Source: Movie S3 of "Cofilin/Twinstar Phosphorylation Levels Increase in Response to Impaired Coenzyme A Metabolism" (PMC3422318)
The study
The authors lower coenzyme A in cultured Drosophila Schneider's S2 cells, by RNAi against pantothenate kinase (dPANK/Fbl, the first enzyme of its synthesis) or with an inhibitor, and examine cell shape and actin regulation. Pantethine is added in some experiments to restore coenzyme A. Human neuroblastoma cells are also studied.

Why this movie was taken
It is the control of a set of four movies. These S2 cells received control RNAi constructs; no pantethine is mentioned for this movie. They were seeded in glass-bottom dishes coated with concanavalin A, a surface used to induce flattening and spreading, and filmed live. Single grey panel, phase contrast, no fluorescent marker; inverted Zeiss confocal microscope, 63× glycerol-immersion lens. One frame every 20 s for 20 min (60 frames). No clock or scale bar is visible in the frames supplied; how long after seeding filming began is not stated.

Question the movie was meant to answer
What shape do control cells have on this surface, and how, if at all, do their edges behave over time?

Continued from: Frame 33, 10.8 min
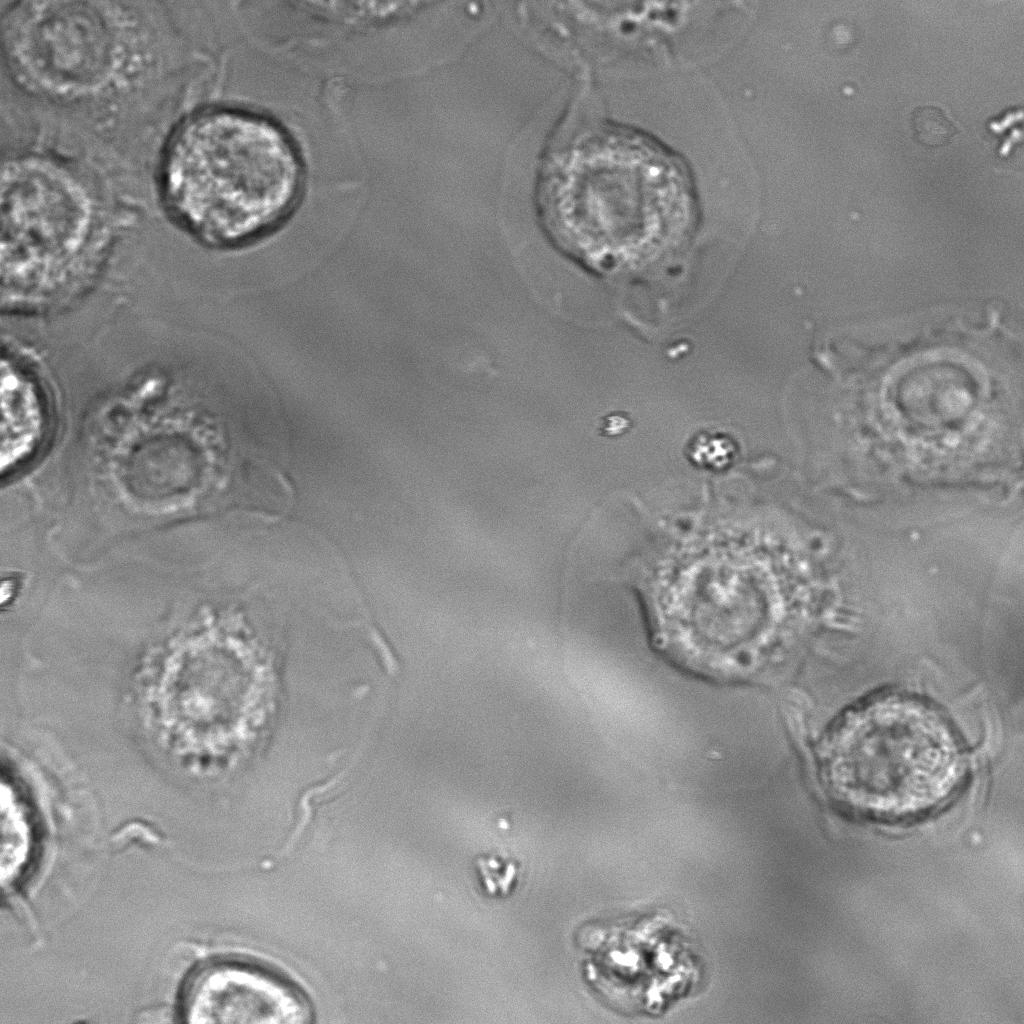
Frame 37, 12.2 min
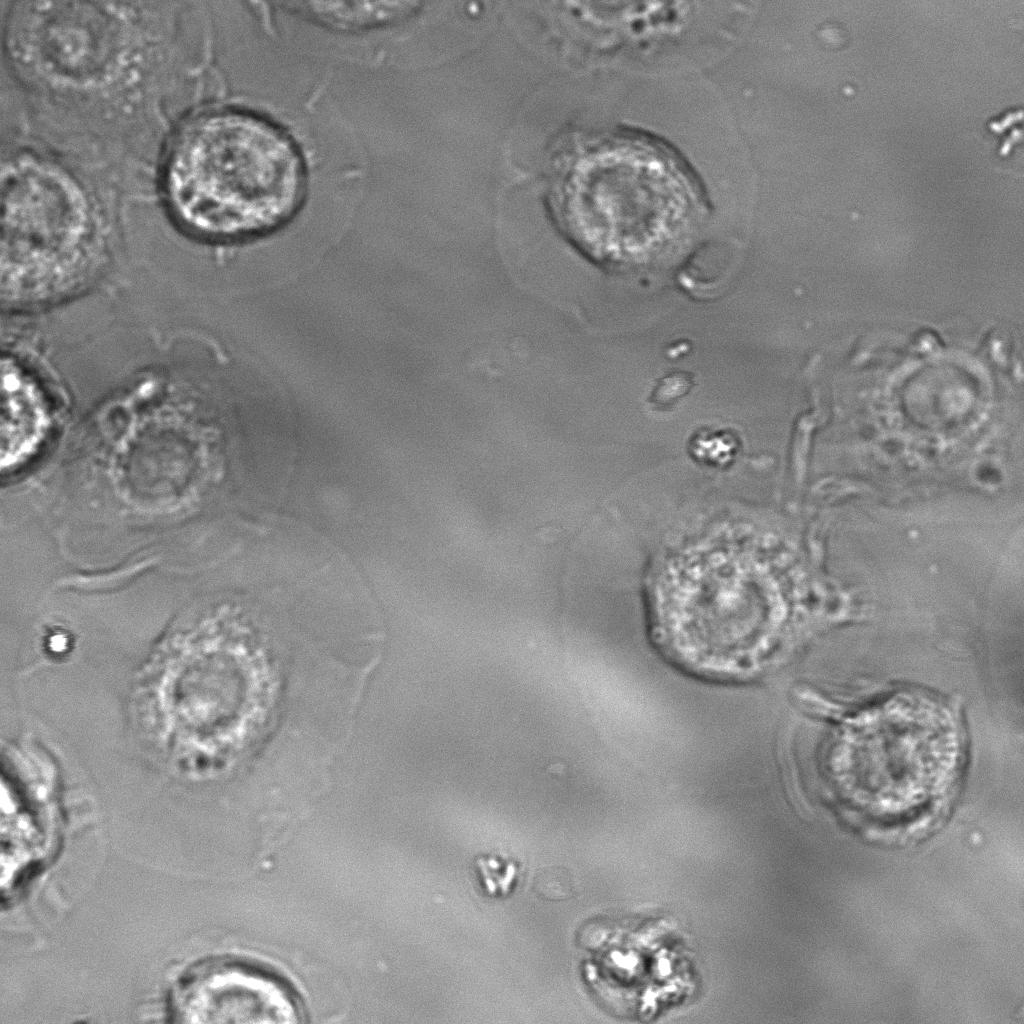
The control cells again turn folds into vacuoles, so ruffling is probably feeding fluid uptake as well as edge renewal. In the far-right cell, a ridge on the lower margin condenses at the corner into a triangular fold by 11.5 min, then leaves a round, dark vacuole at 12.2 min. This strengthens the earlier macropinosome guess, though membrane sealing and uptake are not directly shown. The upper-middle cell's two vacuoles shrink and disappear meanwhile, and another lower fold curls into an open cup by 12.2 min, perhaps a further attempt.

That cell's process toward its neighbour thins and disappears by 11.9 min, and its teardrop-shaped organelle zone becomes oval, supporting tension that has now been released. The centre-right cell does the opposite: short spikes on one flank give way to a tapered, vacuole-bearing extension.

The large disc raises a long ridge along its lower flank within about 20 s and largely flattens it in the next 20 s, while a border fold thickens on the other side. The far-right cell's flank refolds too, so ruffling continues without loss of spreading.

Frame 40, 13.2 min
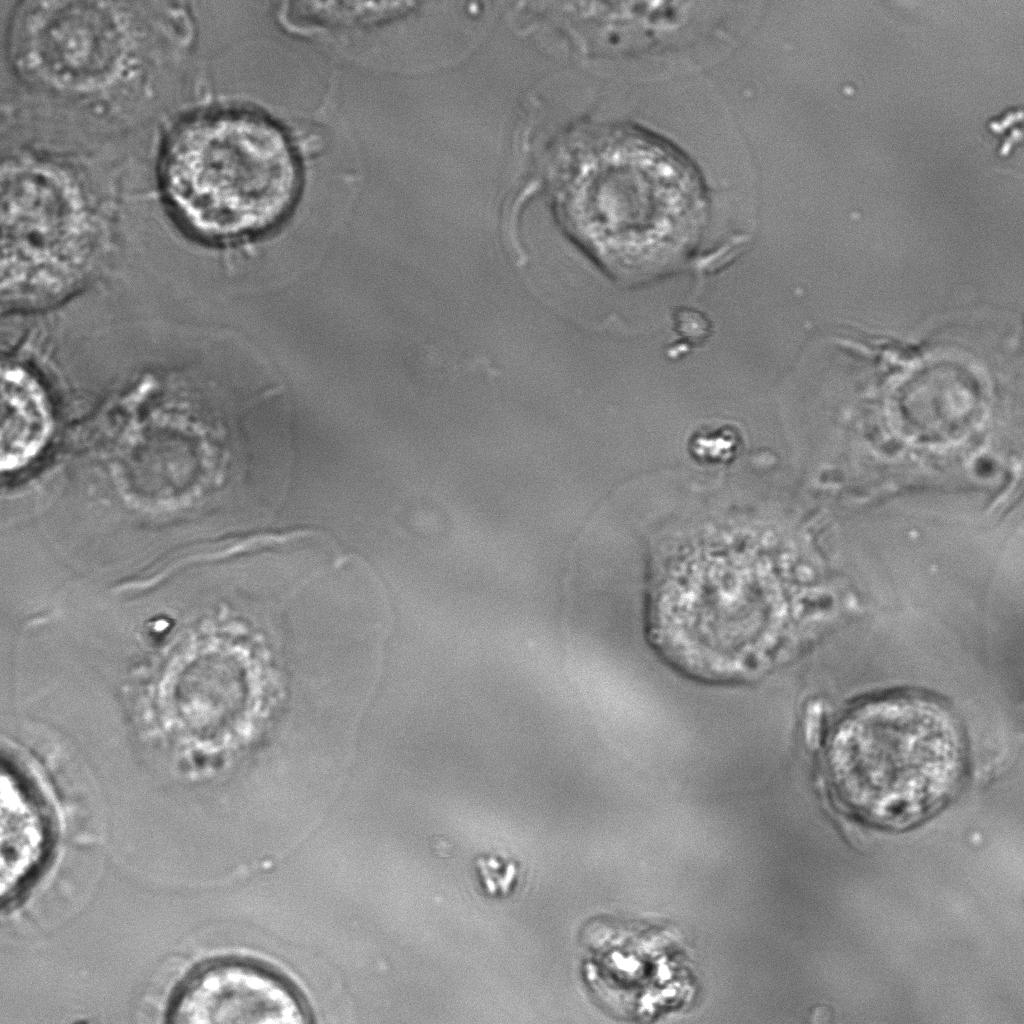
The control cells keep sending folds around rims that then reflatten. The large disc's border fold lengthens along the upper rim in successive frames while the trailing end fades, and by 13.2 min its leading end lies beyond the top of the organelle zone, with a small separate ridge standing at the corner of the open-facing side. That flank's dent has meanwhile relaxed into a smooth arc, as expected of an actin wave with re-spreading cortex around it. A refractile particle nears the disc's organelle zone, but it jumps and turns irregularly from frame to frame, so it is probably loose above the cell and reports nothing about inward actin flow.

The upper-middle cell's cup collapses to a crescent, then a straight ridge, without a visible vacuole, so this macropinocytic attempt probably failed; a new fold rises on its opposite flank. The far-right cell keeps its dark vacuole, replaces its tall flank fold with smooth lamella and refolds above. The thick cell at lower right draws its loose outer folds against the body, with thin lamella visible on the other side.

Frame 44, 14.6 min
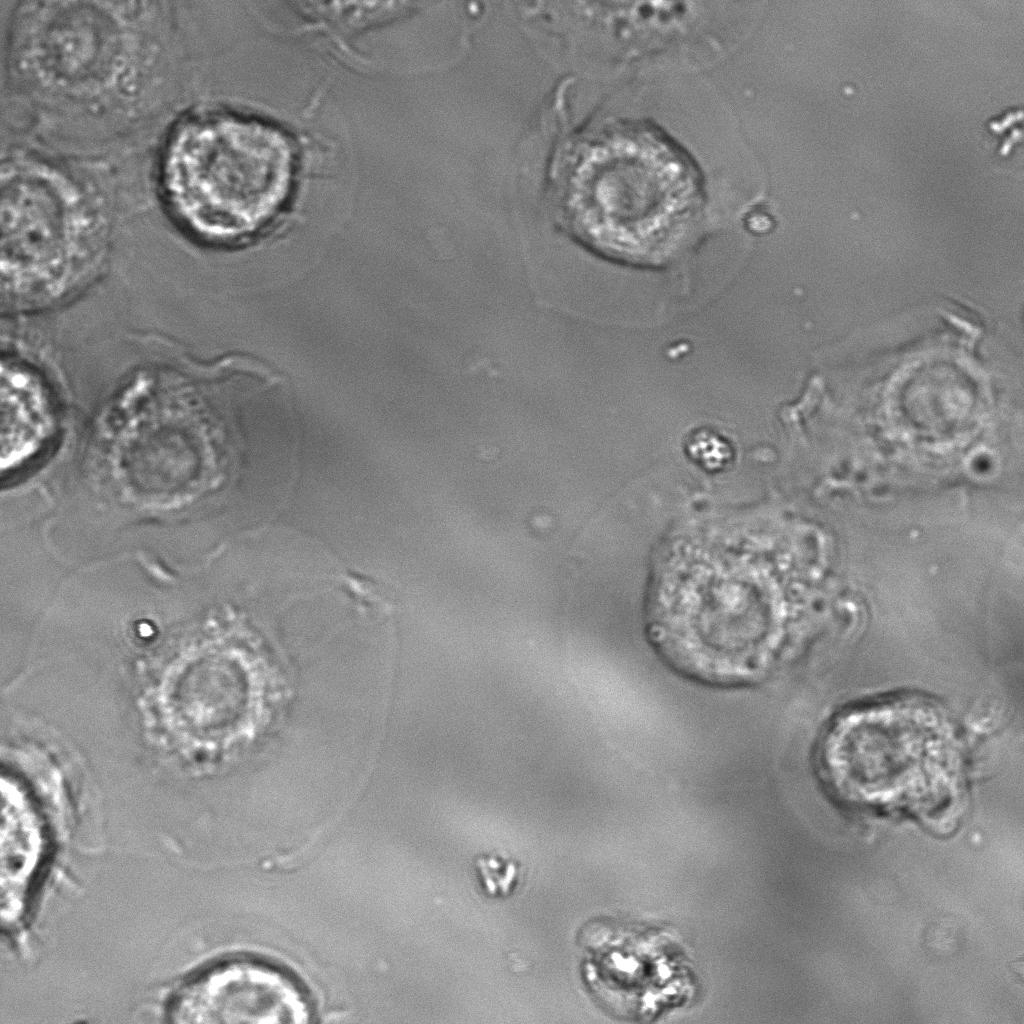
The control cells pull rims far inward and restore them within a minute. The large disc's main border fold moves inward by 13.6 min, and by 13.9 min a notch in the edge almost reaches the organelle zone. By 14.2 min much of the gap is refilled by thin lamella, leaving short ridges. Inward actin flow and local contraction could both draw it in, and renewed actin assembly probably refills it. Ahead of the notch, the small ridge at the corner keeps stepping around onto the open-facing side, so one stretch of rim is drawn in while its neighbour carries the wave on. The opposite margin meanwhile raises a sinuous fold and flattens it.

In the far-right cell, the upper fold shifts onto the inner flank and crumples into a hairpin there, while other folds ruffle the outer side; its dark vacuole is still there about two and a half minutes after it formed, so it is more than a passing fold. The centre-right cell raises an upright loop around a dark lumen on its flank from 13.6 min, which looks like an open cup. The thick lower-right cell swaps sides: smooth lamella replaces its outer folds, while large folds rise on the opposite flank, suggesting that protrusive activity relocates without lasting polarity.

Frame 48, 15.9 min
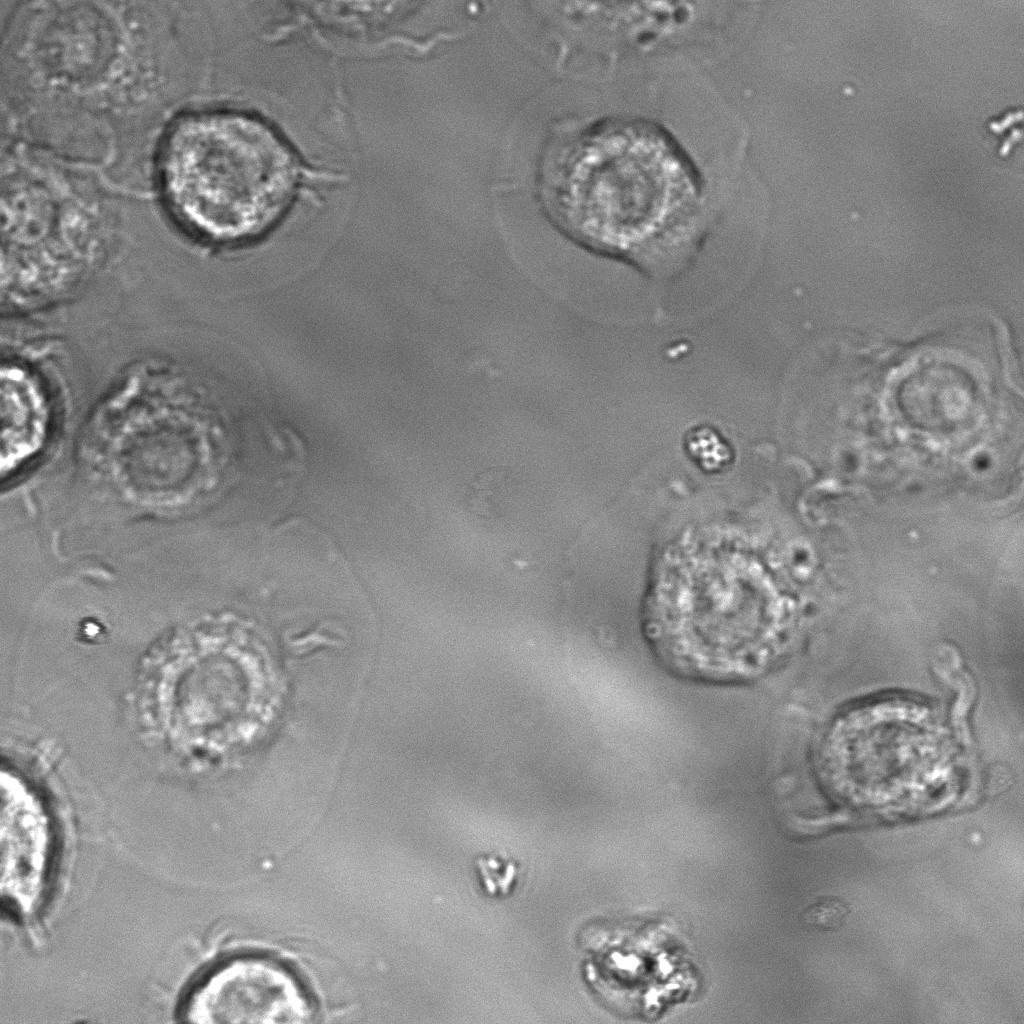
The control cells now show their clearest fluid-trapping event. The centre-right cell's upright loop thickens into a ring around a dark lumen at 14.9 to 15.3 min, and by 15.6 min it has contracted to a round, dark vacuole with a bright rim. This is what a closing macropinocytic cup should look like, although a fluid tracer would be needed to prove sealing. The far-right cell gains a second dark vacuole behind a small fold on its inner side, beside the older one.

The large disc folds its open-facing flank from both ends at 14.9 min, and the edge between is drawn in by 15.3 min. The lower ridge fades before the two meet. The upper one curls into a hairpin, becomes a closed loop behind new lamella by 15.6 min, and by 15.9 min has shrunk and moved toward the organelles, as inward flow would carry it; it shows no vacuole so far.

The thick lower-right cell refines my side-swapping reading: its folds now sit at two opposite corners with smooth margin between, as if activity spread both ways from one flank. The far-right cell's fold moves down its flank to a curled corner, while a new one rises opposite. The organelle zones of the upper-middle and thick upper-left cells are drawn to points, the latter toward converging spikes, suggesting local tension inside still-spread lamellae.

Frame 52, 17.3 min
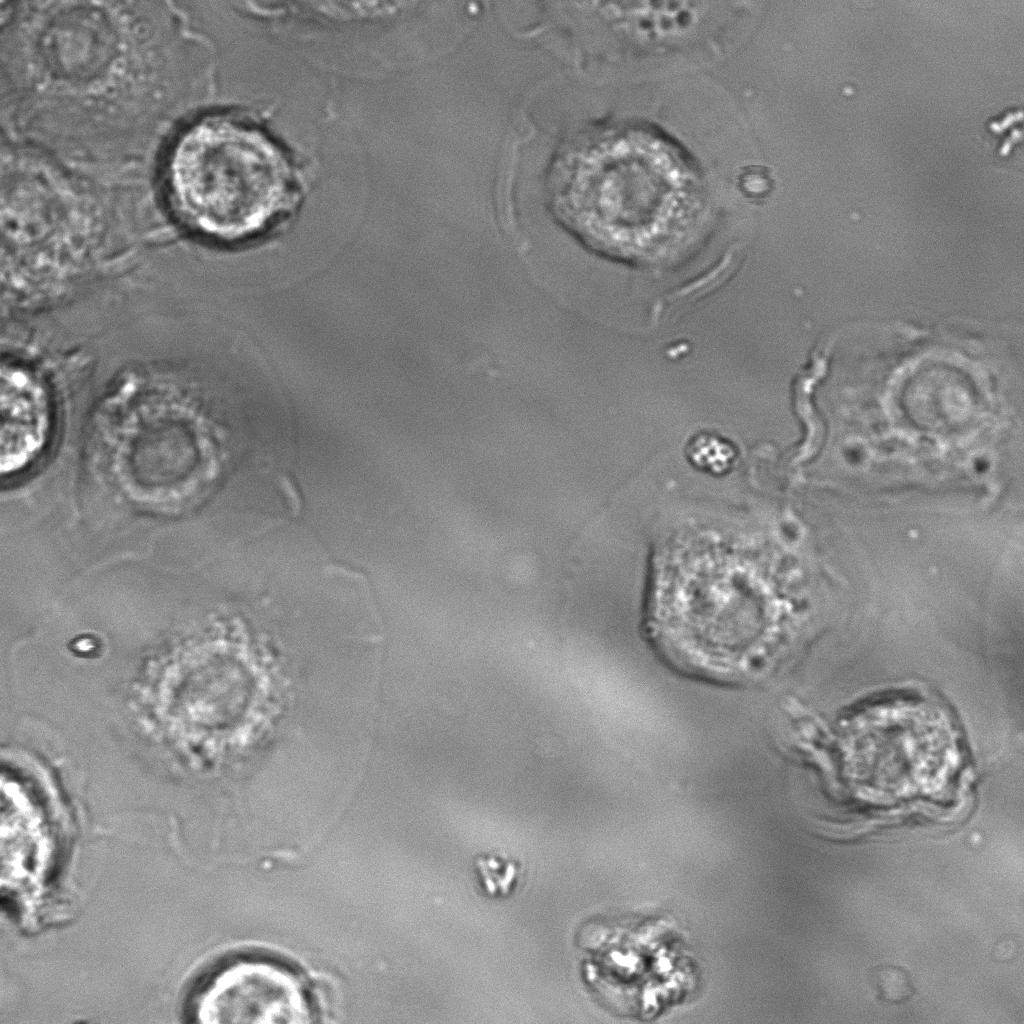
The control cells are clearing old folds while firing new ones, and releasing tension without losing their spread shape. The large disc's loop fades to a faint ring beside its organelles by 16.6 min, then disappears. It leaves no lasting vacuole, so clearance by inward flow and disassembly now looks likelier than completed macropinocytosis there. Meanwhile a curl starts partway along the disc's lower margin at 16.3 min, spreads both ways into a sinuous ridge by 16.9 min, farther on the open side, and is mostly flat by 17.3 min. That again fits a spreading actin wave with recovery behind it.

The upper-middle cell's organelle zone is drawn to a new point, toward a spike on its inner flank, at 16.3 to 16.6 min, and then becomes less pointed as the spike goes; the thick upper-left cell rounds up as its converging spikes shrink. Both support transient tension. The upper-middle cell then folds on two opposite flanks.

The far-right cell raises a tall fold along its inner flank between 16.6 and 16.9 min and keeps both vacuoles, the older now past five minutes. The centre-right cell's vacuole fades by about 17 min, but another ring rounds up around a dark lumen above it. The thick lower-right cell loses its upper fold and gathers others on its opposite side and base.

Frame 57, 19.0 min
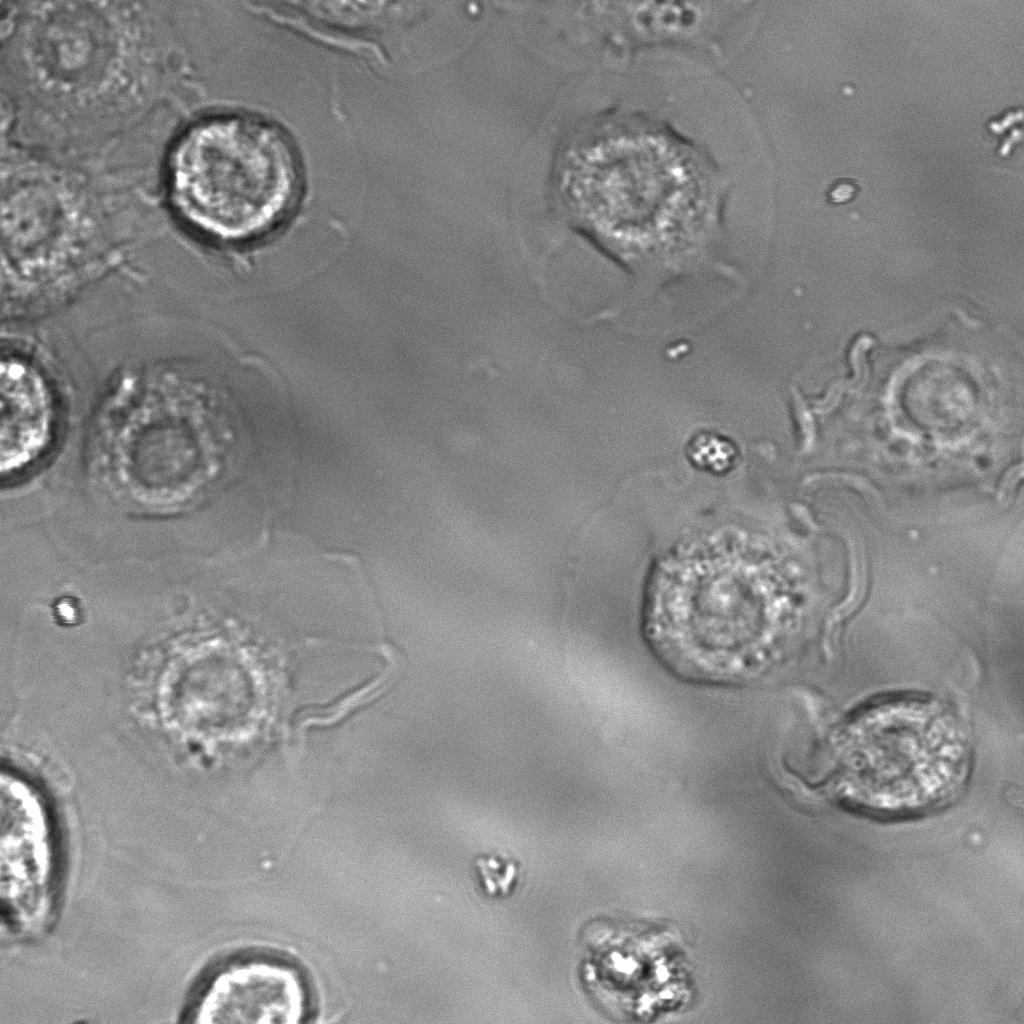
The control cells sustain their ruffle cycle to near the end of filming, and the large disc gives its most complete wave. The ridge I called mostly flat at 17.3 min left a remnant at its leading end, which now grows and climbs the open-facing flank in every frame, while the margin behind it spreads into a thin, smooth arc. By 19.0 min the fold meets a straight ridge on that flank, and its trailing end has been drawn nearly to the organelles. This fits travelling actin assembly plus inward flow; the straight ridge, perhaps bundled actin, may hold the edge at that corner.

The upper-middle cell pulls its side fold in to the organelles by 18.0 min, then regains a smooth lamella. The centre-right cell's quiet flank ignites from about 18.3 min. The far-right cell re-spreads, then refolds. One of its dark vacuoles vanishes and the other fades by 19.0 min, though the centre-right cell's vacuoles also fade, so focus may contribute.

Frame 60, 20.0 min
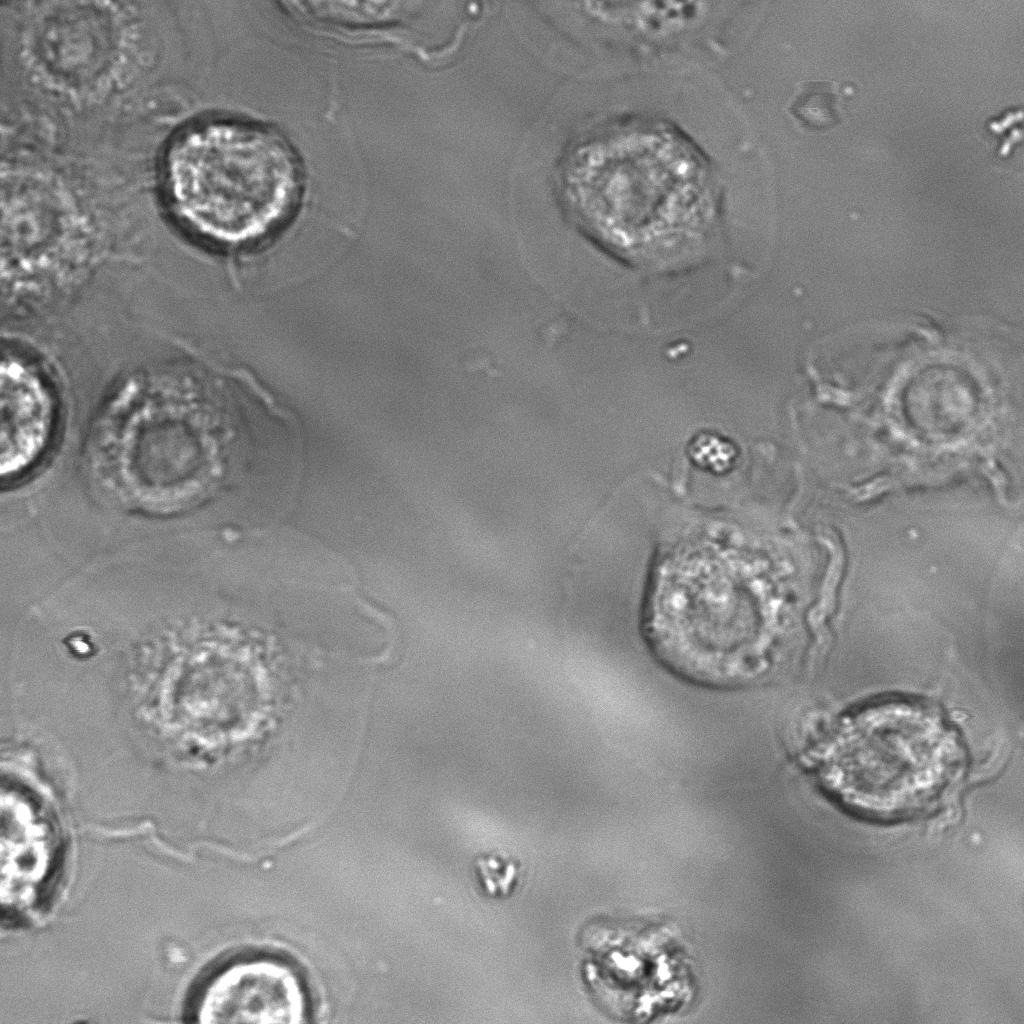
The control cells end the movie still broadly spread, with their rims folding and recovering. The large disc completes its wave: the fold's inner end curls beside the organelles by 19.3 min. Within the next 20 s most of the fold is gone, a smooth lamella closes the indentation, and only a small loop is left near the organelles, which clears by 20.0 min. Inward flow and disassembly probably remove the old actin while new assembly rebuilds the edge. The straight ridge fades too, so it was no lasting support, although a kink remains at that corner.

The disc's lower margin refires by 19.7 min, roughly three minutes after its previous wave, and is breaking into segments by 20.0 min. This fits a recovered, re-excitable cortex.

The far-right cell replaces its tall side folds with thin lamella while refolding below, and the thick lower-right cell draws one flank's folds against its body as ruffles rise opposite. The control baseline is thus a flat, rounded shape with a constantly renewed edge; actin's role remains inferred.

